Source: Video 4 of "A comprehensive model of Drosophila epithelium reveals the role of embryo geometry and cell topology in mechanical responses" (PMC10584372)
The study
The authors apply known or local forces to the cell layer of living Drosophila embryos at the cellularization stage, when membranes are growing in from the surface to form cells that are still open on their basal side towards the yolk. They use flexible polymer cantilevers or magnetically pulled ferrofluid droplets, and compare tissue movement with a 3D computer model of the embryo.

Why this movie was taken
It is a ferrofluid experiment. A droplet placed in the cell layer on one side of the embryo is pulled by a magnet, giving a concentrated local force. Grayscale is brightfield; red is CellMask, a fluorescent dye marking cell membranes. Single panel, 67 frames, with part of the embryo in view and its surroundings to the right. There are no labels, printed clock or scale bar. Frame interval, scale, exact genotype, and whether the magnet is removed during the movie are not stated for this file.

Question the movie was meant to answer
How does the cell layer, near the droplet and elsewhere in the embryo, behave when force is applied locally?

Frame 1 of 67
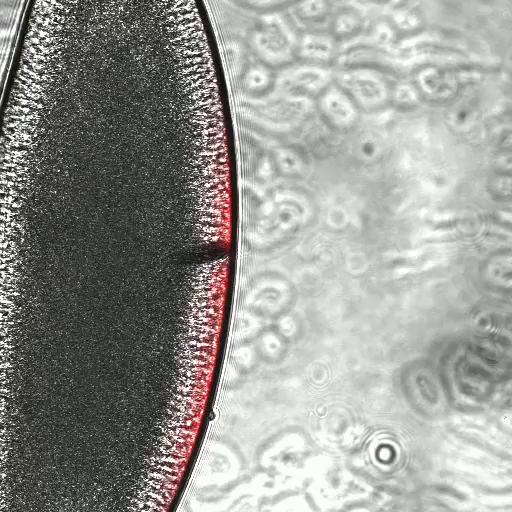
The embryo is building its first epithelium. In *Drosophila* cellularization, known from other work, about 6,000 nuclei sit beneath one shared plasma membrane, which grows inward between them. Actomyosin lines the advancing furrow tips, microtubules surround the nuclei, and each forming cell stays open basally to the yolk. Neighbours are thus joined laterally by continuous membrane and cortex, and the whole sheet is confined outside by the stiff vitelline envelope and inside by viscous yolk cytoplasm.

Here the light-scattering yolk makes the core dark, while the peripheral layer is brighter and faintly striated perpendicular to the surface, as expected of columnar cells in formation. CellMask marks membrane along the outer part of one flank only, probably because the dye was delivered there, so its absence opposite does not mean cells are missing. How far the furrows have advanced cannot be read at this scale.

On the labelled flank, a dark wedge spans the layer from the surface toward the yolk. This is probably the ferrofluid, perhaps with its shadow. The layer on either side is smooth and follows the envelope, with no obvious large distortion. Pulling the droplet will test whether deformation stays local or spreads through the sheet, and whether the tissue flows or stores elastic energy. One frame cannot show whether force is already acting.

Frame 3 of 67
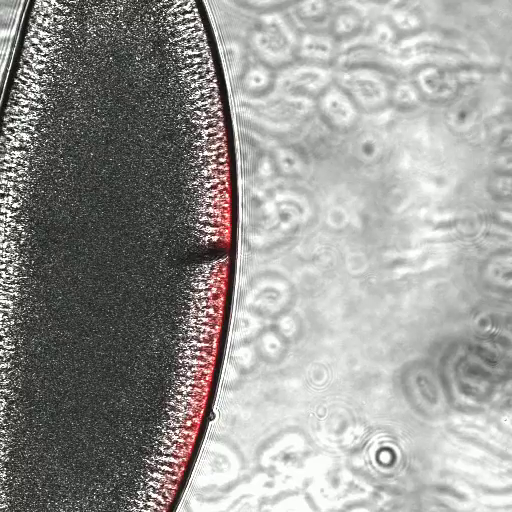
The cell layer holds its position over these first frames. The dark wedge stays at the same place along the labelled flank, and the striations and CellMask-marked membrane on either side show no progressive stretching, crowding or sliding. The opposite flank also keeps its contour. Only the fine speckle of the yolk changes from frame to frame, with no consistent direction, so it gives no evidence of a coherent yolk flow.

This stillness fits two states: the magnet is not yet pulling appreciably, or the pull is already balanced by the connected cortex and membranes and by contact with the envelope. The first is more likely, because neither side of the droplet looks compressed or stretched, but the frames cannot prove it. Either way, this interval is a useful baseline: the tissue's own drift is small here, so any later sustained displacement centred on the droplet would be easier to attribute to the applied force.

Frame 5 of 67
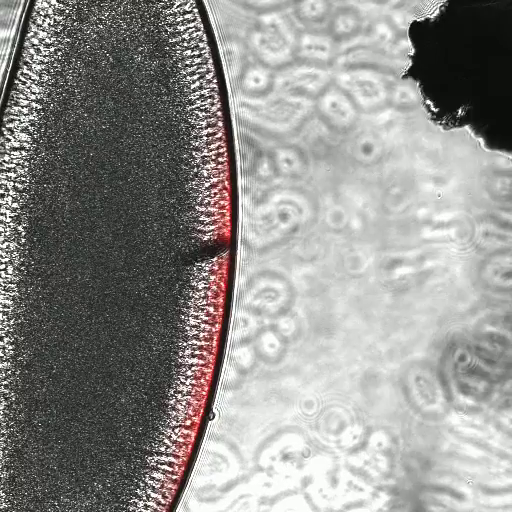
The droplet is now probably under magnetic load, and the cell layer around it has begun to yield. A ragged opaque body, almost certainly the magnet, enters beside the embryo only in the current frame, which supports the earlier reading that the first frames were an unloaded baseline. In that same frame the dark wedge tilts: its outer end shifts slightly along the surface toward the magnet, while its tail toward the yolk barely follows.

The pull points outward and along the flank, but the envelope keeps its contour, so it probably blocks outward motion and leaves the tangential part to drive sliding. CellMask-marked tissue still abuts the droplet on its trailing side, with no visible gap, suggesting that neighbouring cells are carried along through their shared cortex and membranes. Any compression ahead is too small to establish, and the opposite flank shows no clear response.

One small step cannot separate elastic stretch from viscous flow; whether the displacement keeps growing or levels off will be more informative.

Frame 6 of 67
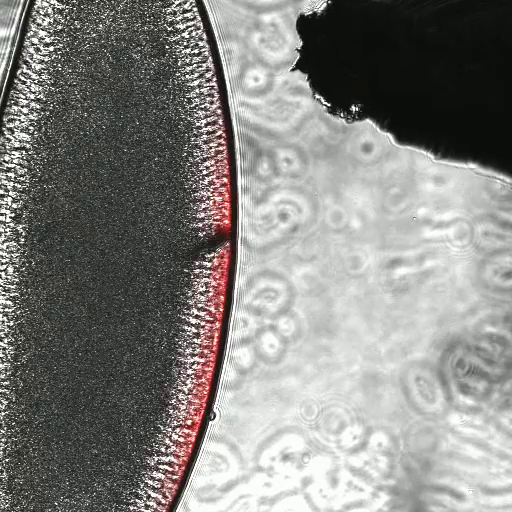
The cell layer is yielding further as the magnet advances, and the motion is now clearly a slide along the surface. The outer end of the droplet has moved about 0.9 cell width farther along the flank toward the magnet (taking one striation of the layer as one cell), while the envelope and a speck stuck to it stay put, so the tissue is moving inside the shell rather than the whole embryo shifting.

The slide is not confined to the droplet. The striations ahead of and behind it shift the same way, still by roughly a quarter of a cell width ten or more cells away. Shared membrane and cortex are therefore already passing the pull along the flank. The cells nearest the droplet move perhaps half as far as it does, so tissue is probably stretched behind and squeezed ahead, although CellMask-marked tissue still meets its trailing face without a gap.

The yolk-side tail follows but lags, leaving the wedge more oblique. The layer is probably sheared across its depth, with resistance from the yolk and open basal ends. The opposite flank shows no clear shift.

Because force probably rose with the magnet's approach, this extra displacement cannot yet be called creep.

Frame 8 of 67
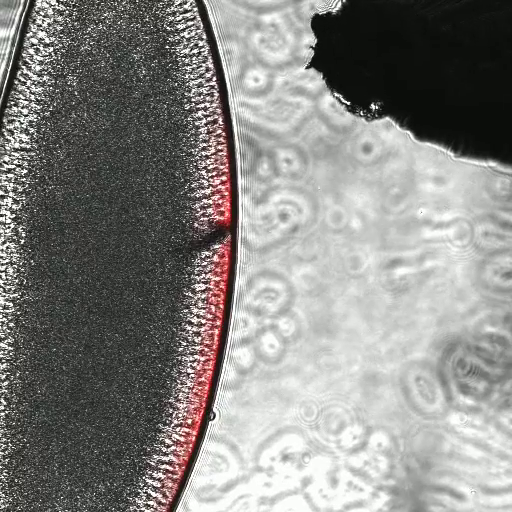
The cell layer keeps sliding toward the magnet even though the magnet has stopped approaching and has backed away by about one and a half cell widths. The droplet's outer end advances a further 0.6 cell width over these two intervals, while the envelope and its attached speck stay fixed. If the force is no longer rising, this is the first hint of creep: part of the resistance is probably viscous, from yolk and cytoplasm, or from a cortex that relaxes under load. The magnet's height above the embryo is unknown, however, so constant or falling force is an inference.

The yolk-side tail now follows at least as far in the same direction, so displacement reaches through the layer's depth, although the wedge stays oblique. Striations ahead and behind keep sliding with it, but less than the droplet.

The opposite flank has begun to move too, in the other direction: its layer and the adjoining yolk edge away from the magnet's end by about a tenth of a cell width. The step is close to the detection limit, but it has the same sign along most of that flank. A closed sheet around nearly incompressible yolk could respond this way, with tissue or yolk displaced on one side returning along the other.

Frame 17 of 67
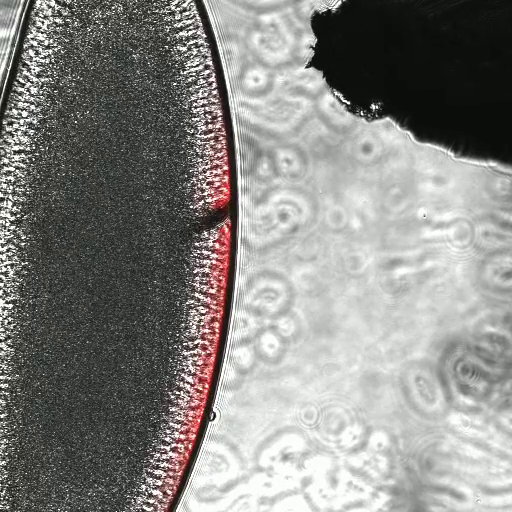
The cell layer keeps creeping under a pull that is now probably nearly steady. The magnet holds its place almost throughout, yet the droplet moves on along the flank by about two cell widths. This strengthens the creep reading, because a purely elastic sheet would be expected to settle quickly once the force held. Part of the resistance is therefore probably viscous drag from yolk and cytoplasm, friction against the envelope, or slow remodelling of the cortex. The later steps are somewhat smaller, a possible sign that elastic resistance is building, but they are uneven.

The yolk-side tail travels with the outer end and the droplet's slant hardly changes, so shear across the layer has stopped growing. Cells a few widths ahead and behind move less than half as far as the droplet, and cells twenty widths behind still move about a quarter of a cell width. Tissue behind is therefore being stretched and tissue ahead compressed, most steeply beside the droplet. CellMask now reaches deeper into the layer at the leading face, as crowded or folded membrane would.

The opposite flank drifts a further fifth of a cell width away from the magnet's end, and the yolk beside it goes the same way. Yolk beneath the loaded flank moves with the droplet, so the yolk is sheared between two counter-moving flanks.

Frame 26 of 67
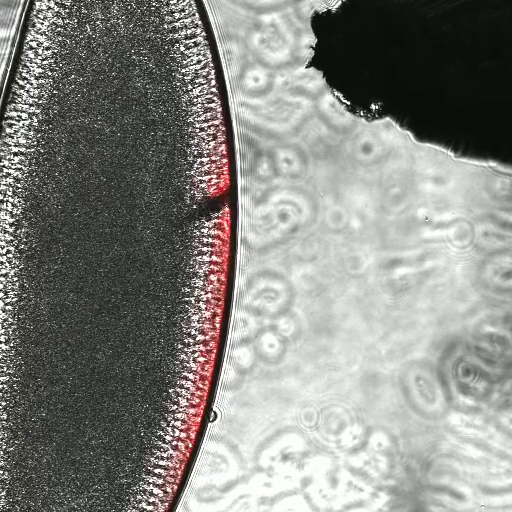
The cell layer is still creeping with the magnet held in place, but more slowly. The droplet advances about one and a half cell widths along the flank, roughly three-quarters of what it covered in the preceding nine intervals, and neither stops nor springs back. Continued yielding supports a viscous contribution, through drag from cytoplasm and yolk or turnover of the cortex, while the falling rate supports the earlier hint that elastic resistance is building. Their shares remain unresolved until the load is released.

The droplet keeps nearly the same slant, so apical and basal parts of the layer are moving together. CellMask-marked membrane forms a rounded patch just ahead of it that extends farther toward the yolk than before and moves with it, consistent with cells being pushed together there, although dye pooling could look the same. Behind it the labelled layer stretches and follows without visible tearing.

The opposite flank slips another fifth of a cell width in the reverse direction, carrying neighbouring yolk with it. This keeps the response embryo-wide rather than local: the sheet appears to slide around the yolk inside the fixed envelope.

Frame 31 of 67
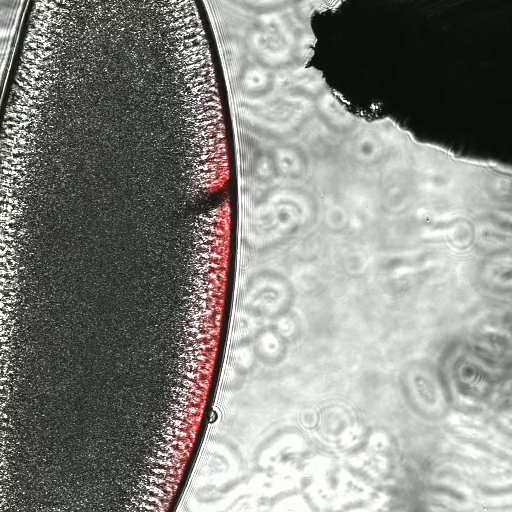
The cell layer keeps giving way under the held magnet, but now slowly: the droplet's outer end advances by about half a cell width in five intervals, little more than half the rate of the preceding stretch. Stretched cortex and membrane behind the droplet and crowded cells ahead probably share more of the load as they deform. The advance has not stopped, so this is a decelerating creep rather than a plateau.

The yolk-side tail now moves farther than the outer end, by nearly a whole cell width, and the wedge becomes slightly less oblique. The basal part of the layer is therefore catching up, as expected if it had been held back mainly by viscous drag. The rounded CellMask-rich patch remains pressed against the leading face, and labelled tissue still abuts the trailing face, with no sign of an opening tear.

The opposite flank continues its reverse drift by about a tenth of a cell width. Since loading began it has slipped by roughly 0.6 of a cell, while the droplet has been carried about six and a half. The load is strongly concentrated near the droplet but is felt across the embryo.

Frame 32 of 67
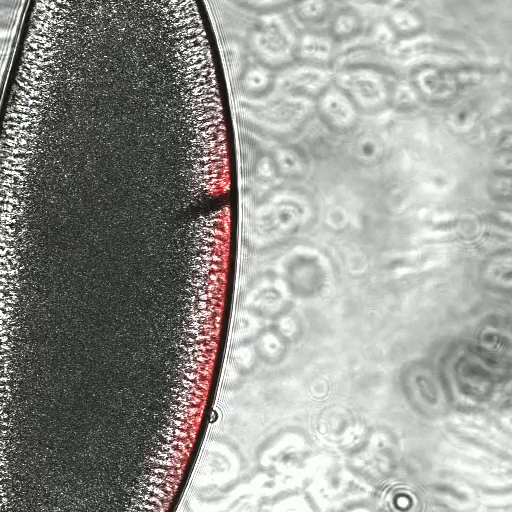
The cell layer recoils as soon as the pull ends, showing that it stored part of the deformation elastically. The magnet has left the field, and within this single interval the droplet's outer end springs back along the flank, away from where the magnet was, by about 0.8 cell width. That is several times faster than the preceding creep. The envelope and its speck stay fixed, so the tissue itself moved. The yolk-side tail shifts back about half as far, so recoil is strongest near the apical surface.

Striations on both sides recoil with the droplet, ahead and behind alike, by amounts that shrink with distance. Stretched cortex and membrane behind, together with compressed cells ahead, probably drive the return, with actomyosin or microtubules as candidate springs.

The CellMask-rich patch ahead changes outline as the droplet becomes less oblique, but it stays dense and just as deep, so this step does not separate crowded cells from membrane or dye held at the droplet.

The opposite flank has not yet turned back. Its reverse drift has simply halted, as if the recoil begins at the most strained tissue and takes longer to reach the far side. The coming frames should show how much displacement remains, and so how much was lost to viscous flow or remodelling.

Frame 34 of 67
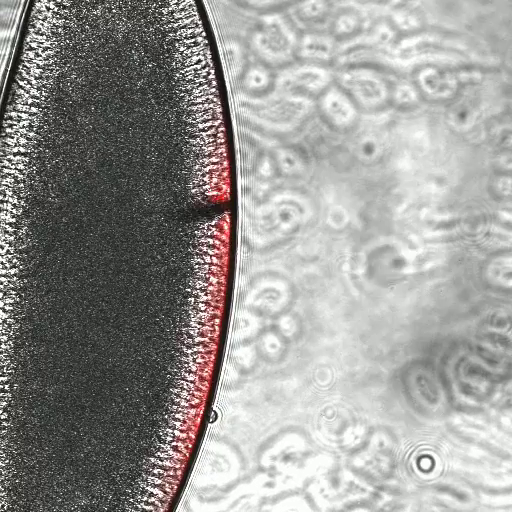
The cell layer is still recoiling, but more slowly. Over these two intervals the droplet's outer end moves back along the flank by about 0.7 cell width in total, in two nearly equal steps, each less than half of the single step just after release. This decelerating return is what stored elastic tension would produce when it works against viscous drag from cytoplasm and yolk, with no magnetic force left to oppose it.

The yolk-side tail shifts less, so the wedge has returned to about the modest slant it had before the pull. This supports the earlier suggestion that recoil is strongest near the apical surface: the shear added across the layer has been undone, probably because the apical cortex and membrane return faster than the basal side, which is open to viscous yolk.

CellMask-rich tissue ahead and the labelled cells behind move back with the droplet, as expected if they remain connected. The envelope stays fixed.

The opposite flank now reverses as well, returning by about a tenth of a cell width toward its starting place, with adjacent yolk. Its turn follows the release of a force applied on the other side, so its earlier drift was very probably part of the mechanical response and not independent movement.

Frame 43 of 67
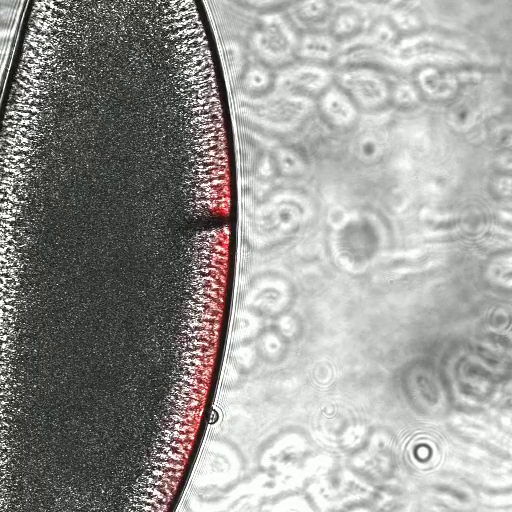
The cell layer is still relaxing toward its unloaded arrangement, now in a slow phase. The droplet's outer end slides back along the flank by about one and a half cell widths over these nine intervals, two-thirds of it in the first four, and is still moving at the end. This slowing fits a fading elastic restoring force working against viscous drag, although slow remodelling of the actomyosin cortex could add a similar tail.

The yolk-side tail also moves back, though slightly less than the outer end, and the wedge is now less oblique than before the pull. The basal side therefore keeps more of its displacement than the apical side, as expected if it was dragged along late and is slow to leave viscous yolk.

CellMask-marked tissue follows the droplet back with no gap. The dense patch ahead persists rather than dispersing, and labelling also strengthens at the trailing face, where crowding is not expected; membrane folds or dye gathered at the droplet are therefore at least as likely as crowded cells.

The opposite flank keeps returning, by about a tenth of a cell width, so both sides relax together, though neither has regained its starting position.

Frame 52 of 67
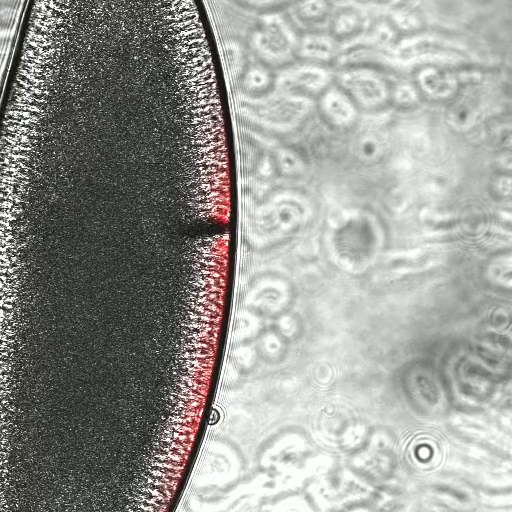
The cell layer is still relaxing, long after the pull ended, but slowly. The droplet's outer end creeps back along the flank by a little under one cell width over these nine intervals, about half of the preceding nine. The steps are small and fairly even, without a clear stop.

This long tail after a fast recoil points to more than one relaxation time. Residual elastic tension probably works against viscous cytoplasm and yolk, and against friction at the envelope, while turnover of the actomyosin cortex may dissipate some of it; displacement alone cannot separate these.

The yolk-side tail moves back too, by slightly less, and the droplet now lies almost straight across the layer. Because it was tilted before the pull, this is not simple recovery: the basal end remains farther from its starting place than the apical end. CellMask-marked cells stay against both faces, with no gap, and both faces remain densely labelled. The envelope is fixed.

The opposite flank returns by only about a twentieth of a cell width more, near the limit of what can be resolved. Permanent deformation still cannot be judged while motion continues.

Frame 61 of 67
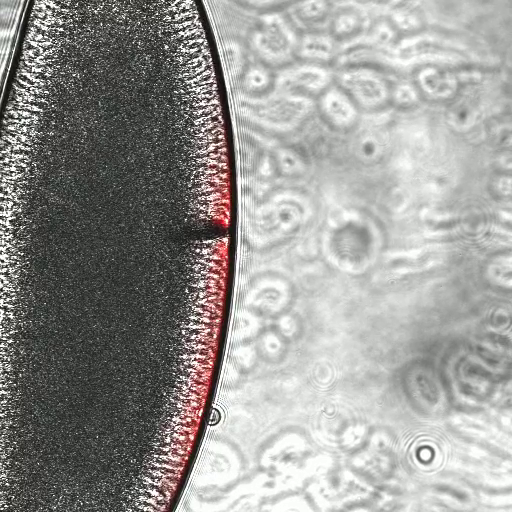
The cell layer's visible relaxation has become very slow. The droplet's outer end drifts back along the flank by a little under half a cell width over these nine intervals, against nearly one in the preceding nine, in small steps that all have the same direction. This slowing is expected as the remaining elastic tension runs down against viscous cytoplasm and yolk. Slow is not the same as complete: the droplet still lies more than two cell widths from where it started.

The yolk-side tail moves back about as far as the outer end, so the layer now slides as a unit and its slant is steady. CellMask-marked tissue still abuts both faces, showing no opening tear after the load cycle. Dense label persists at both the leading and trailing faces, perhaps membrane folded or dye held against the droplet, with some residual crowding ahead possible.

The displacement that remains could reflect viscous flow or cortical remodelling during the pull, local damage, or simply unfinished recovery. The opposite flank moves too little in this interval to be distinguished from drift, and it too remains short of its starting position.

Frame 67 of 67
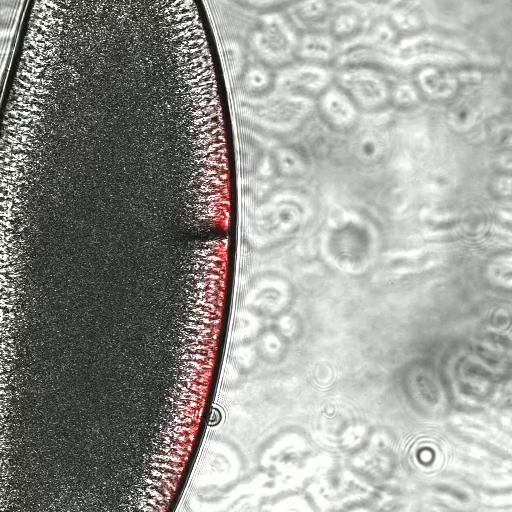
The cell layer ends the movie still displaced and still drifting back slowly. The droplet returns along the flank by only about a quarter of a cell width over these six intervals, at a rate slightly below the previous stretch, so no plateau is established. Its outer end remains about two cell widths from its starting place, some 30 percent of its peak excursion, and the yolk-side tail keeps an even larger share. Both ends now move together, so the remaining drift is slow sliding of the whole layer against viscous cytoplasm, yolk and perhaps the envelope rather than unwinding shear.

CellMask-marked tissue still meets both faces of the droplet, and both stay densely labelled, so dye or folded membrane held at the droplet remains as plausible as lingering crowding.

Across the load cycle, fast recoil followed by a long tail indicates viscoelastic behaviour with substantial elastic storage. The response was not confined to the loaded flank: the opposite flank slipped the other way during the pull and has since regained only about half of that small shift. Displacement alone cannot identify whether actomyosin, membrane or microtubules act as the spring, nor fix how much deformation is permanent.

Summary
The forming epithelium behaves as a connected, viscoelastic sheet that slides beneath a fixed envelope, with its cells open basally onto viscous yolk. No frame interval is given, so times are frame numbers, and lengths are in cell widths, taking one striation as one cell. At frames 1–3 the layer is at rest. As the magnet arrives (frames 5–6), the droplet pulls the layer along the flank, outer end first, and the layer shears across its depth. With the magnet nearly still (frames 8–31), the layer creeps on at a falling rate until the droplet has moved about 6.5 cell widths. Tissue on both sides follows without a visible gap but moves much less, so it is stretched behind and compressed ahead. Meanwhile the opposite flank slips about 0.6 cell width the other way. When the magnet leaves (by frame 32), the loaded side recoils at once, then ever more slowly; the opposite flank turns back from frame 33. By frame 67 the droplet's outer end has regained about 70 percent of its peak displacement and the opposite flank about half. The springs probably lie in cortex, membrane or microtubules.

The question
The movie largely answers the question. Near the droplet, cells shear under load (frames 5–6), creep (8–31), then recoil quickly but incompletely (32–67), so elastic storage is substantial, with slower dissipation alongside it. Elsewhere, the response is long-range. At peak load, cells a few widths from the droplet have moved about 2.5 cell widths, those 10 widths ahead about two, and those 20 widths behind nearly one. The opposite flank and its adjacent yolk move in reverse, while yolk beneath the loaded flank moves with the droplet. The authors' simulation of a pulled embryo shows the same counter-motion. The layer therefore responds as one closed shell coupled through, or around, its yolk. One section cannot show how the movement passes around the ends or out of plane. Without force, scale or time calibration, the movie yields no stiffness or viscosity, and it cannot name the responsible structure; magnetic-bead work at cellularization found that tissue softening depended on microtubules rather than actomyosin contractility (PMC6509404).

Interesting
1. The opposite flank moves against the pull (frames 6–31) and returns after release. The reversal makes a mechanical cause nearly certain. Either yolk returns along the far side and drags the sheet, or the sheet is pushed around the ends of the embryo. Whole-embryo light-sheet imaging with yolk tracers would show which moves first.

2. The yolk-side tail lags at first loading and in early recoil, catches up late in the hold (frames 26–31), and keeps more residual offset than the outer end. Viscous drag on the basal side fits this timing, but uneven pull along the droplet could contribute. Pulling at different depths and speeds would help: drag should depend on speed, stiffness much less.

3. About 30 percent of the peak displacement remains at frame 67, while slow drift continues. This could reflect cortical remodelling, local damage, droplet slippage past cells or unfinished recovery. Longer recordings, varied hold times and unpulled droplet controls, with and without actin, myosin or microtubule inhibition, would separate these.

4. CellMask becomes dense deep at the leading face during the pull and stays so, and the trailing face brightens after release. Crowding alone does not predict the trailing signal; folded membrane or dye held at the droplet might. A genetically encoded membrane marker at cell resolution would decide.

